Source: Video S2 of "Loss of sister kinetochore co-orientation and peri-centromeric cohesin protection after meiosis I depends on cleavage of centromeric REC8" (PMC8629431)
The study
The authors move spindle-chromosome complexes (SCCs) between mouse oocytes at different meiotic stages by microsurgery and virus-envelope fusion. They ask whether sister kinetochore orientation and protection of peri-centromeric cohesin are set by the chromosomes or by the cytoplasm.

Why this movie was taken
SCCs carrying dyads (paired sister chromatids) from metaphase II (MII) oocytes were fused with germinal vesicle (GV) oocytes, which have not yet entered meiosis I and contain their own bivalents. This procedure dissolves the existing microtubule-kinetochore attachments. Oocytes were later released from GV arrest. Three panels: left, MIIcyt+GV, a control GV oocyte given MII cytoplasm only; middle and right, MII-SCC+GV oocytes (the right one is labelled "MIarrest"). A dashed outline marks the transplanted dyads in the middle panel at the start. H2B-mCherry (magenta) marks chromosomes; eGFP-CENPC (green) marks kinetochores. Live confocal imaging; methods give 26 sections 2 µm apart every 15 min. No clock or scale bar is visible in the frames seen.

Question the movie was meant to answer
When transferred dyads must make new attachments in an oocyte entering meiosis I, how do their sister kinetochores orient, and what becomes of the dyads?

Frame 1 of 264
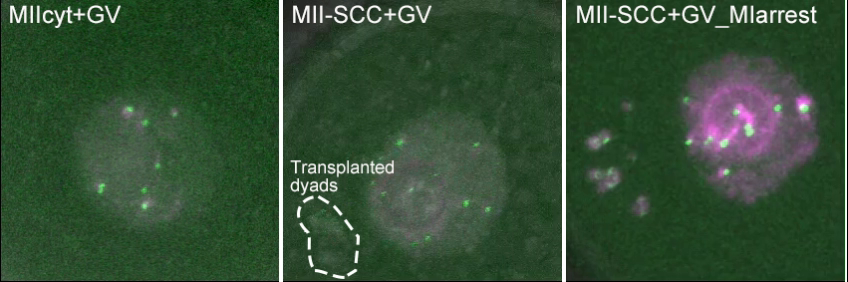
Each oocyte here is held in prophase of meiosis I, and those in the middle and right panels also carry chromosomes that have already completed that division. Normally, a bivalent's sister kinetochores face the same pole in meiosis I, so homologs separate while shugoshin-PP2A shields peri-centromeric cohesin from separase. In meiosis II, the sisters face opposite poles and that remaining cohesin is cut. Dyads that must attach afresh in meiosis I cytoplasm therefore test whether orientation and protection travel with the chromosome or come from its surroundings.

All three germinal vesicles are still intact. Host chromatin fills each as diffuse H2B-mCherry. It also forms a rim around the nucleolus, faint in the middle oocyte and strong in the right one, where dense patches of probable pericentric heterochromatin stand out too. eGFP-CENPC foci sit on or beside these patches, with fewer foci than the 40 centromeres of 20 bivalents, consistent with clustering and with some lying out of view.

The dyads lie outside the nucleus: in the right oocyte as several separate compact H2B bodies, some with weak CENPC, and in the middle one barely detectable within the outline. Their scatter fits loss of the MII spindle, though microtubules are unlabelled. Their faintness probably reflects limited incorporation of the reporters so far. The control contains no donor chromosomes.

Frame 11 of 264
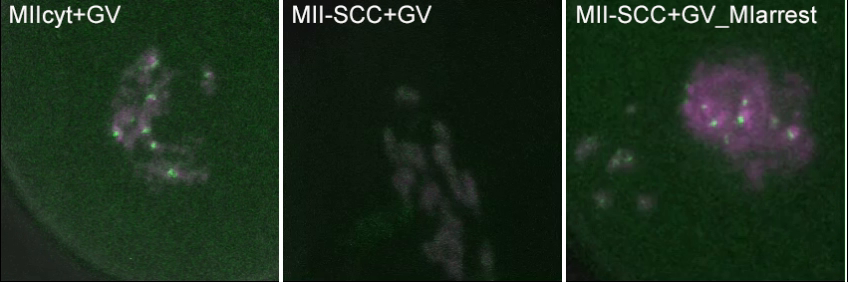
The control and middle oocytes leave prophase arrest and enter meiosis I, while the right oocyte lags. Release from arrest normally lets Cdk1-cyclin B rise, driving condensin-dependent compaction and dismantling the lamina. In the middle oocyte, host chromatin first coarsens into clumps still packed in a nucleus-shaped mass, then resolves into separate, elongated bodies, probably bivalents. The control's diffuse nuclear H2B gives way to a loose arc of condensed chromosomes bearing CENPC foci. Loss of that haze fits nuclear envelope breakdown releasing unbound H2B, although the envelope is unlabelled.

The right oocyte's chromatin is still one mass, but its outline has become irregular and the perinucleolar rim less distinct, perhaps the start of the same transition.

Donor dyads remain apart from host chromatin there, somewhat rearranged. In the middle oocyte only a weak haze, uncertainly donor material, lies beside the bivalents. Envelope loss should now expose both chromosome sets to one cytoplasm, but sister kinetochore orientation cannot yet be read.

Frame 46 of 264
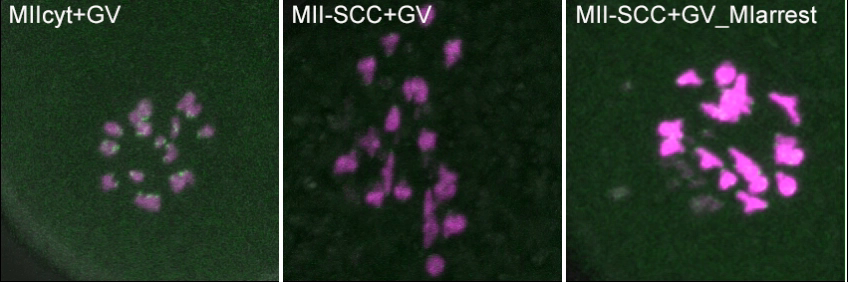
All three oocytes have now reached prometaphase-like states, and the right one has caught up. Its host chromatin breaks into clumps early in this interval, about 45 min into the movie, then resolves into compact, separate bodies that spread into an open ring. This confirms the suspected meiotic entry and fits condensin compaction after envelope loss. The control's bivalents also space out into a ring, with CENPC foci at their margins. In other work on mouse oocytes, chromosomes form such a belt around an acentrosomal microtubule ball before stable biorientation, and that is probably happening here, though microtubules are unlabelled. The middle oocyte's bivalents shorten but remain scattered in an elongated group.

In the right oocyte, the faint donor bodies lie closer to the host ring, several at its edge and one still apart, so they are probably being gathered toward the same spindle. Their H2B stays far weaker than the host's, supporting poor reporter incorporation. The abrupt late host brightening is probably an imaging change and not new H2B, because host chromatin in the middle oocyte brightens about 1.7-fold at the same time point. It saturates the right oocyte's chromatin and hides CENPC, so sister orientation remains unreadable.

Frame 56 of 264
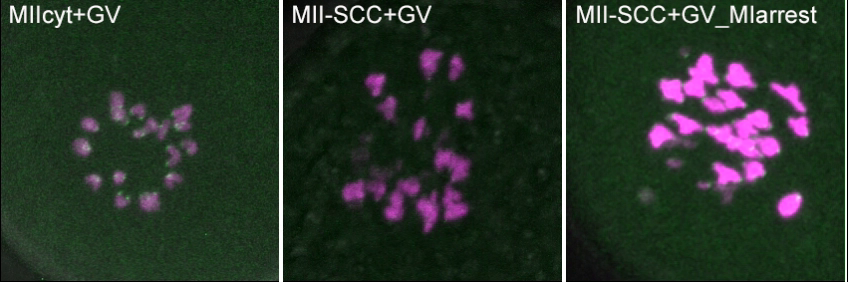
The host bivalents are still searching for stable attachments, and no panel shows a metaphase plate. The control's ring widens early and then largely holds. Several bivalents carry their CENPC foci on the side facing the ring's empty centre. In other mouse oocyte work, centromeres point inward like this when microtubules engage kinetochores while chromosome arms are pushed outward, so lateral attachments are probably forming here.

In the middle oocyte, most bivalents gather at one end of the group, leaving others dispersed. In the right oocyte, clumped host chromatin separates into individual bodies that fill the former ring's interior. One body as bright as the host chromatin now lies well apart, probably a bivalent that is not yet congressed or has just entered the imaged volume.

The right oocyte's faint donor bodies stay along the edge of the host group, with one still separate. They are near the presumed spindle but not clearly incorporated, and their CENPC pairs remain unresolved.

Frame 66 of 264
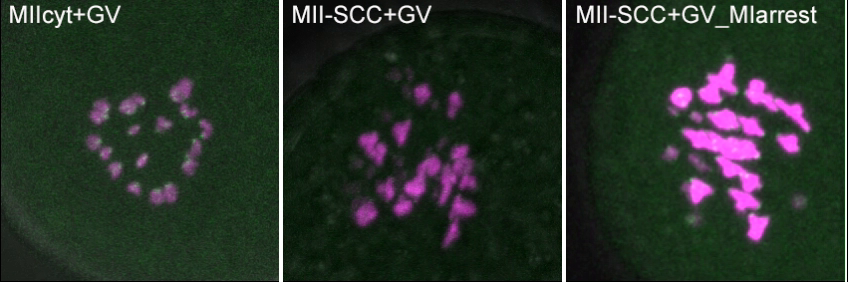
Host bivalents in the right oocyte appear to be coming under tension as kinetochores engage opposing spindle forces. Many are drawn out along a roughly shared oblique axis, some with CENPC at their tapered ends, as expected when homologous centromeres are pulled toward opposite poles. They do not yet form a plate. The formerly isolated bright body is no longer apart, while a bivalent now lies at the near end of the group, so it has probably congressed.

The faint donor dyads also change position. Some now sit between bivalents along one side, while others stay outside the group, suggesting that the same spindle is capturing them. They remain small and compact, and a few show CENPC, but the sister foci cannot be assigned to poles.

The middle oocyte's bivalents draw together, several elongating roughly in parallel, with stragglers and faint, possibly donor, bodies at one end. The control keeps its ring, with a few chromosomes inside, and so seems to be at an earlier attachment state.

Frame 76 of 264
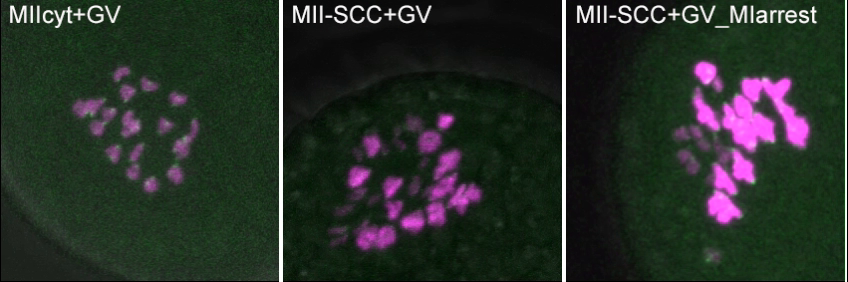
Bivalents and dyads are still exchanging attachments, and no oocyte has built a stable plate. In the right oocyte, host bivalents bunch together and then partly separate again, and their long axes steepen. Several keep tapered ends tipped with CENPC, so kinetochores are probably still under tension while the spindle turns or bivalents reorient within it.

The donor dyads there increasingly gather along one flank of the host group, several as close neighbours. Microtubules have probably captured them, but they are not aligned among the bivalents. Unbalanced pulling toward one pole or incomplete attachment could explain this. One detached body with CENPC remains apart, and another leaves view. Sister foci still cannot be assigned to poles.

The middle oocyte's bivalents regroup into a looser, open cluster, with small faint bodies, probably dyads, now clearer at one end. The control's ring loses its empty centre as bivalents move inward, consistent with progress from the prometaphase belt toward biorientation.

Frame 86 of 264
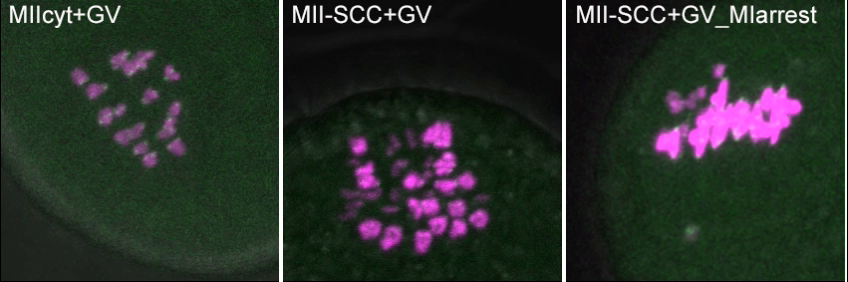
Host bivalents in the right oocyte have now congressed into the first plate-like array, so most homologous kinetochores are probably pulled toward opposite poles. Scattered bivalents close into an oblique band, which then tightens and turns. Many taper on both faces, some tips carrying CENPC, so the spindle axis probably runs across the band. The turning probably reflects rotation of the whole spindle.

The donor dyads do not join this plate. Several stay together on one pole-facing side, and one small body lies beyond a bivalent's tip. This strengthens the case for unbalanced pulling toward one pole, as expected if both sisters face it, but incomplete attachment remains possible and sister CENPC foci are unresolved. The remote CENPC-bearing body stays in the cytoplasm, probably uncaptured.

The middle oocyte's bivalents instead spread into a broad, rounded array with faint, probable dyads at one side and interspersed, either because they remain unaligned or because the spindle is viewed nearly end-on. The control's bivalents reopen a central gap, so its inward move was not lasting congression.

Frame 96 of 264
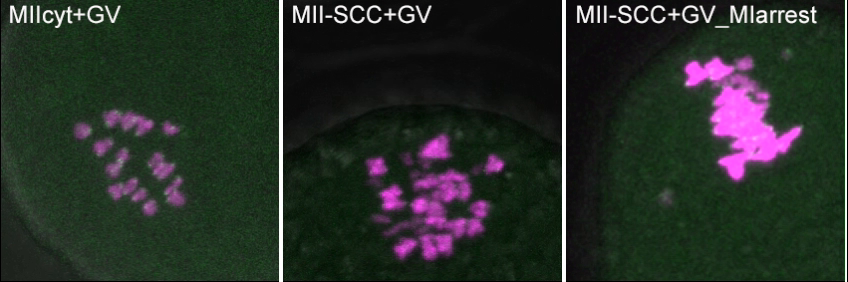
The right oocyte's metaphase I plate is still settling, with homologs under tension but not all bivalents held at the equator. The band swings from shallow to steep as a unit, again probably because the spindle rotates. Its core stays compact, but bivalents at both ends stretch out or stand apart, so attachment correction is probably continuing.

The donor dyads turn with the plate, supporting their capture by the same spindle. Most also close their gap with the host chromatin and now lie against its flank and between outlying bivalents. This weakens a steady one-sided pull, although mono-oriented chromosomes can also oscillate. One faint CENPC-bearing body lies farther beyond that flank. Sister foci remain unresolved.

In the middle oocyte, bivalents crowd centrally, leaving several peripheral. Faint probable dyads at one side look drawn out, perhaps under tension or seen edge-on. The control's clustered bivalents separate, but its open ring persists, still short of metaphase.

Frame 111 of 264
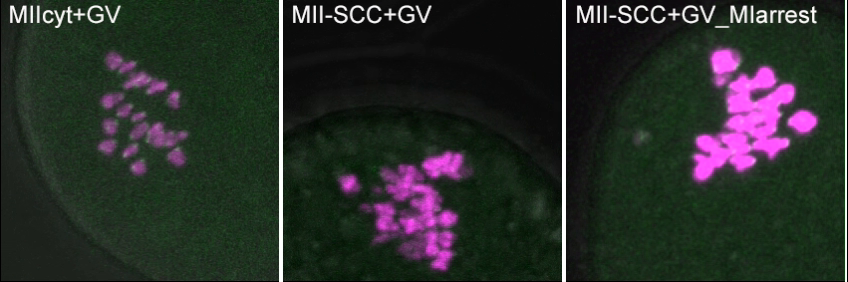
The right oocyte's metaphase I alignment does not last in this view. Its compact plate first broadens, then resolves into a wide array of separate bivalents, many now rounded, with one standing alone at each of two edges. Either attachments are being corrected and bivalents are losing alignment, or the spindle is tilting so the plate is seen more face-on. The rounder outlines and even spacing favour tilt for at least part of the change. Homologs show no coordinated separation, so this is not anaphase.

The donor dyads there first scatter as individual faint bodies on more than one side of an outlying bivalent, which further weakens a shared, steady pull toward one pole. Later only one or two beside that bivalent remain clear; the rest are probably hidden by bright host chromatin or out of view. The remote CENPC-bearing body remains uncaptured.

The middle oocyte's bivalents draw into a narrower, tapering array, still with one outlier. The control's bivalents refill their ring, several slender with CENPC at their tips, suggesting growing tension.

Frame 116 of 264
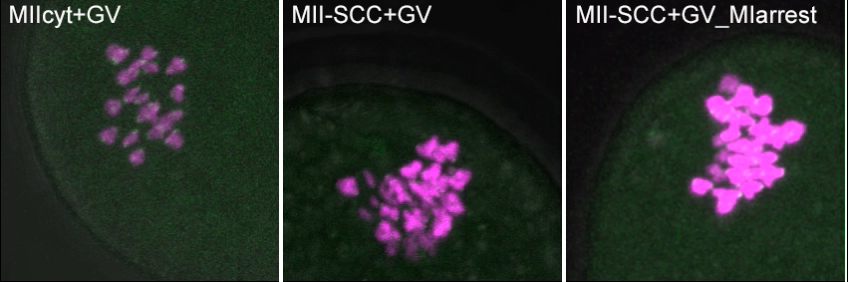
The right oocyte's bivalents are drawing back toward an equator, so the lost alignment was reversible and need not mean that attachments had failed. The broad array narrows into a steep, irregular band. Many bivalents lie across it, some with CENPC at their ends, as expected if homologous kinetochores are again pulled along an axis crossing the band. The formerly lone bivalent on one flank now touches the group, while another stands apart on the opposite side. Spindle tilt may also contribute.

Several donor dyads reappear, supporting the idea that they had been hidden. At least three line up along one pole-facing flank and a faint body sits at the band's end. This revives the case for one-sided pulling, with both sisters possibly facing one pole, but their sister foci remain unresolved.

The middle oocyte's bivalents spread into a rounded array, with small, probable dyads between it and the persistent outlier. The control's bivalents shift positions without forming a plate.

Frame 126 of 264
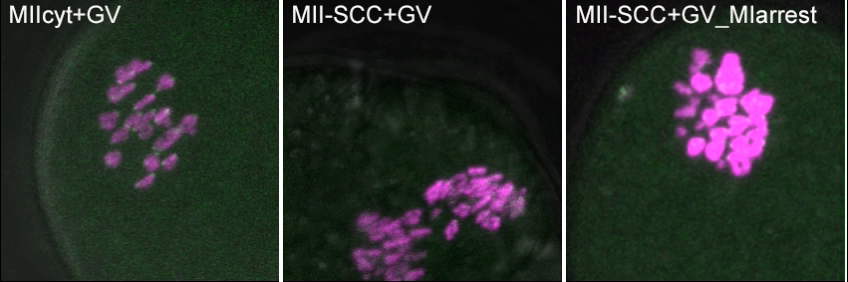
The middle oocyte enters anaphase I, the first coordinated segregation in this movie, a little over 6 h after it began. Its bivalents first become slender and roughly parallel, probably under tension, and then between successive time points its chromosomes split into two well-separated groups, one partly out of view. APC/C has probably activated separase, which cleaves arm cohesin and frees homologs to follow their kinetochores poleward. No donor dyads are clearly stranded midway, although a few bodies trail at the groups' facing edges. The dyads have therefore probably moved with the two groups, but this view cannot show whether they stayed intact or split into sisters.

The right oocyte does not divide, consistent with its MI-arrest label. Its donor dyads stand in a row along one pole-facing flank, beside two brighter bodies, and then stay on that side as the bivalents loosen into a rounder array. If that rounding means the spindle is tilting toward an end-on view, the same side may now be the rim of the plate, so their position no longer argues clearly for one-sided pulling; sister orientation is still unresolved.

The control's bivalents lengthen along a shared oblique axis, suggesting increasing bipolar tension.

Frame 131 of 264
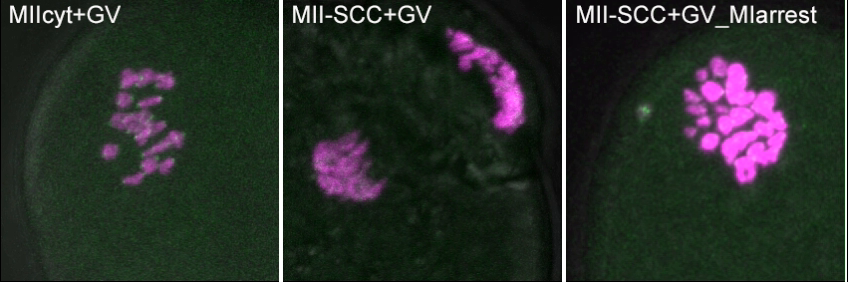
The middle oocyte completes most of its poleward segregation within a single time step. Its two chromosome sets are now far apart. One is spread as a curved sheet just beneath the cortex and the other is a compact mass deeper inside, the asymmetry expected when a polar body is about to form. A dark fold running inward from the cortex at the edge of the outer set may be the first cleavage furrow, although the membrane is unlabelled. Anaphase forces, probably including spindle elongation, have cleared the midzone: the bodies that trailed earlier are gone and no H2B-labelled chromosome lies between the sets. This supports the donor dyads having travelled with the host chromosomes, although very faint ones could be missed. The chromosomes have merged within each set, so whether the dyads stayed whole or split into sisters cannot be read.

The control's bivalents narrow into an irregular band, many lying across it, consistent with progress toward biorientation; one remains off to the side. The right oocyte stays undivided, its small donor dyads still along the same side while the host bivalents shift only slightly.

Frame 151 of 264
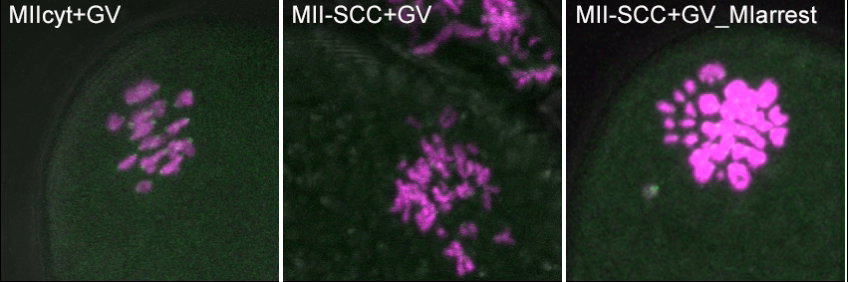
The middle oocyte leaves anaphase I and moves toward meiosis II. A curved boundary now separates the cortical chromosome set from the oocyte, so a polar body has probably formed. The inner set stays compact at first, then abruptly resolves into separate bodies in an open array, as expected when chromosomes meet a newly forming spindle without decondensing. Several U-shaped or hollow bodies fit dyads with splayed arms. Small, slender outliers could be single chromatids from split donor dyads, or dyads seen edge-on; without resolved CENPC these cannot be told apart.

In the arrested oocyte, at least six small donor bodies fan outward from one side of the undivided host group. That group is rounded, with ring-shaped bivalents, so the spindle is probably seen nearly end-on. Donor bodies in sharp view beside it would then sit at the plate's rim, where bioriented dyads could lie, and not clearly toward either pole.

The control's slender bivalents keep their shared tilt, still under probable bipolar tension without anaphase.

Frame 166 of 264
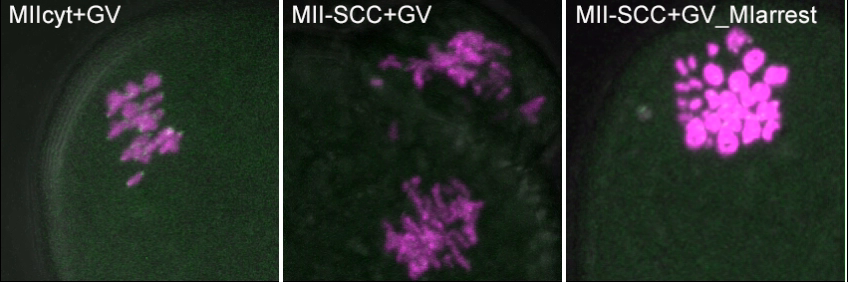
The middle oocyte is gathering its retained chromosomes, probably onto a metaphase II spindle, but several small ones are left out. The inner set first spreads into slender bodies, many roughly parallel, then draws into a compact cluster. Midway through, small, dim bodies lie on both sides of it, toward the polar body and away from it. At the end only a faint, slender body toward the polar body can be seen, but the cluster then lies at the border of the view, so the other outliers may simply be out of sight and cannot be counted as absorbed. They could be unaligned chromatids or dyads. No plate is visible yet. The polar body's chromosomes stay condensed, with a few detached pieces.

The arrested oocyte keeps its bivalents together, some ring-shaped, as expected if cohesin still holds their crossovers. The donor bodies stay on the same side but now read as two side-by-side columns, with some neighbours joining or lying end to end. Each couple could be two sister chromatids of one dyad drawn apart, suggesting biorientation without full separation, or simply two neighbouring dyads. Their unresolved CENPC cannot decide this.

The control's bivalents regroup along their shared tilt, one remaining at the end, still without anaphase.

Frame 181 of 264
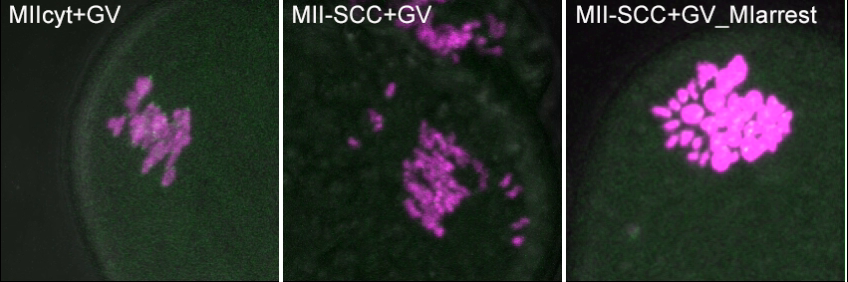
The middle oocyte appears to be assembling metaphase II, but not all of its retained chromosomes can join. The inner set forms slender, nearly parallel bodies, then tightens into a band, while small bodies, about four on each side, sit toward the polar body and toward the opposite cortex. They are dimmer than the chromosomes of the band, as donor chromosomes were before anaphase, although thickness also affects brightness. A single chromatid has one kinetochore and cannot biorient stably, so these outliers strengthen the possibility that donor dyads split at anaphase I, although unaligned dyads remain possible without resolved CENPC.

The arrested oocyte still holds its bivalents together, and they crowd closer. Its donor bodies spread from two columns into a fan of about a dozen, some as couples with visible gaps. If these are sisters under opposing pull, arrest probably preserves their cohesin; neighbouring dyads would look similar. The remote CENPC-bearing body drifts farther away, still uncaptured.

The control's bivalents pack more tightly along their tilt, without anaphase.

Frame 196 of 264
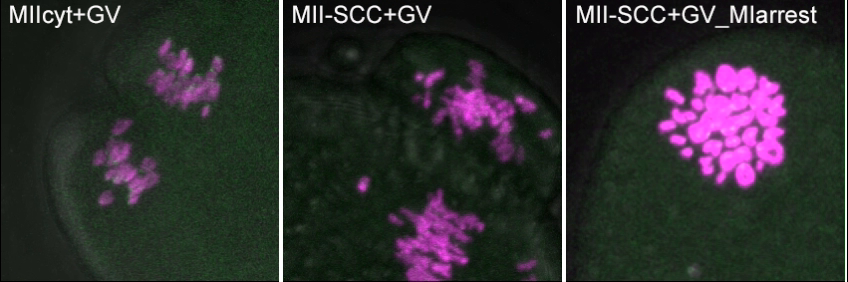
The control oocyte enters anaphase I, showing how host bivalents segregate without donor chromosomes. Its bivalents first line up side by side in a tighter plate, then separate into two similar sets within a single time step, about 9.5 h into the movie, as expected when separase cleaves arm cohesin. No chromosome is left between or beyond the sets, so the outliers in the middle oocyte are more likely donor-derived. Each set now lies beneath its own cortical bulge with a notch between. In activated mouse oocytes at anaphase II, Ran/Cdc42 signalling from each chromosome set polarises the cortex above it, and two such protrusions flank a furrow on a spindle lying parallel to the cortex (PMC8448345); something similar may happen here at anaphase I. Polar body separation is not yet evident.

The middle oocyte's inner set tightens into a plate of parallel, slender chromosomes, then broadens and partly leaves view. Small bodies remain off the plate, although some move closer, consistent with single chromatids making unstable attachments or dyads still congressing.

The arrested oocyte's bivalents spread into a rounded array without segregating. Its donor fan becomes less distinct, with fewer clear couples, so sister orientation remains unresolved.

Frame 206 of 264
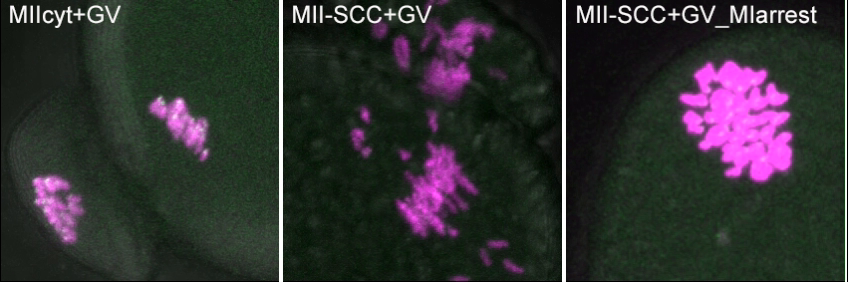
The control oocyte finishes meiosis I, turning its parallel anaphase into an asymmetric division. One chromosome set moves into a bulge that a deep boundary then separates from the oocyte as a probable polar body, while the other stays in the oocyte and compacts into a short, plate-like group. CENPC foci line the cortex-facing edge of the expelled set while chromosome arms trail inward, as expected when kinetochores lead poleward. No strays are left, so host homologs probably segregated cleanly.

The middle oocyte's retained set is now more fully in view as an oblique plate of slender chromosomes, with several small bodies still off it, toward the polar body and toward the opposite side. Their persistence beside an otherwise organised plate strengthens the case for single chromatids from split donor dyads, though unresolved CENPC leaves uncongressed dyads possible.

The arrested oocyte's bivalents narrow from a rounded array into an oblique group without segregating, probably partly by spindle tilt. Its donor bodies can no longer be told from host chromatin.

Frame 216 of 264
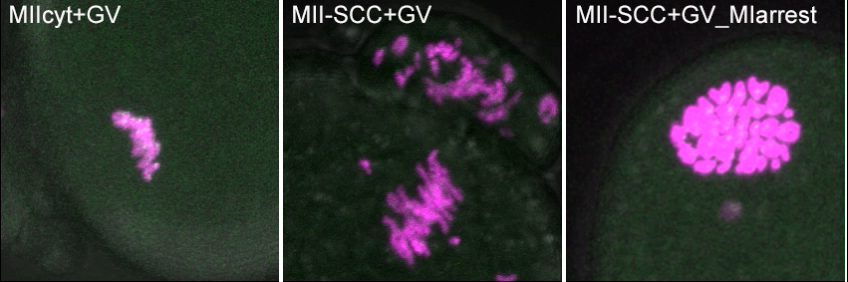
The middle oocyte holds a metaphase II-like plate but still fails to bring every chromosome onto it. Its slender host chromosomes remain parallel across an oblique band while small bodies persist on both sides. Fewer are visible now: the slender one toward the polar body disappears, having either joined the plate or left the imaged volume. Continued failure to align fits single chromatids lacking a second kinetochore, with uncongressed dyads still possible. Its polar body, now clearly outlined, contains scattered condensed chromosomes with no plate.

The control's polar body leaves view while its retained set stays a narrow, turning band without strays. Much of its visible CENPC lies along the face away from the division site, as expected if kinetochores that led anaphase have not yet reoriented for meiosis II.

The arrested oocyte's bivalents round up again without segregating, probably through spindle tilt. The remote body now shows clearer H2B alongside faint CENPC, supporting its identity as an uncaptured donor chromosome.

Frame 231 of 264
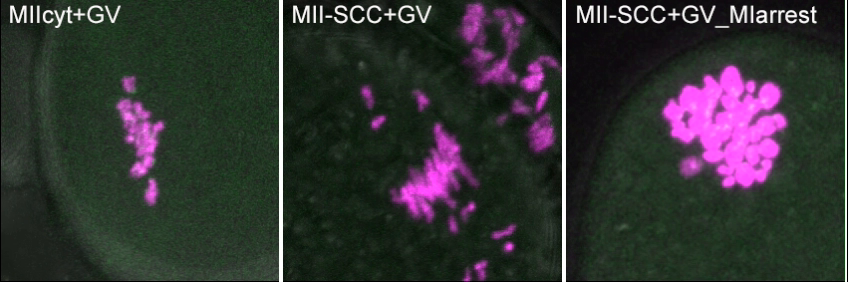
The middle oocyte keeps its metaphase II-like plate, but more chromosomes turn out to be excluded from it. The slender host chromosomes align into a clean, parallel row, then the row tightens, while small bodies now number about three toward the polar body and several on the opposite side. The drop in strays I noted last time therefore probably reflected imaging depth rather than congression. Strays toward both presumed poles, beside well-aligned neighbours, best fit single chromatids each tethered to one pole, so donor dyads probably split at anaphase I. Unresolved CENPC still leaves whole dyads possible.

The control's retained dyads loosen and string out, one separating at each end. These lie in line with the band rather than toward its faces, suggesting dyads still settling onto the new spindle, not anaphase.

The arrested oocyte's bivalents turn without segregating. The remote CENPC-bearing body approaches their edge and remains separate; late capture or movement of the whole spindle could explain this.

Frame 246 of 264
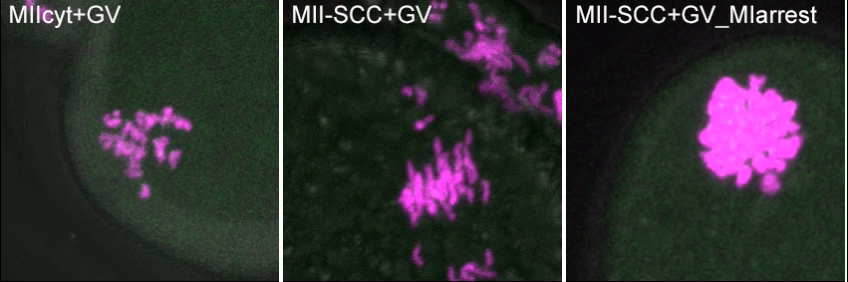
The middle oocyte holds its metaphase II-like plate in probable arrest, still unable to align every chromosome. Slender host dyads at one end of the plate stretch out and then return to a clean parallel row, so the spindle probably keeps a working equator. Small bodies still shift position on both sides without joining the row. This is what single chromatids held toward one pole would do, though unresolved CENPC leaves whole dyads possible.

The control's string of dyads opens into a loose array of separate, compact bodies and then partly regathers. They form no two opposed sets, so this is either unfinished alignment or spindle tilt, not anaphase. Its polar body briefly reappears outside the cortex with scattered condensed chromosomes.

The arrested oocyte's bivalents round into a rosette and pack together, still unsegregated, probably as the spindle turns. The formerly remote CENPC-bearing body stays at their edge as the group shifts, which favours late capture, although its fuzzy, rounded form differs from its neighbours.

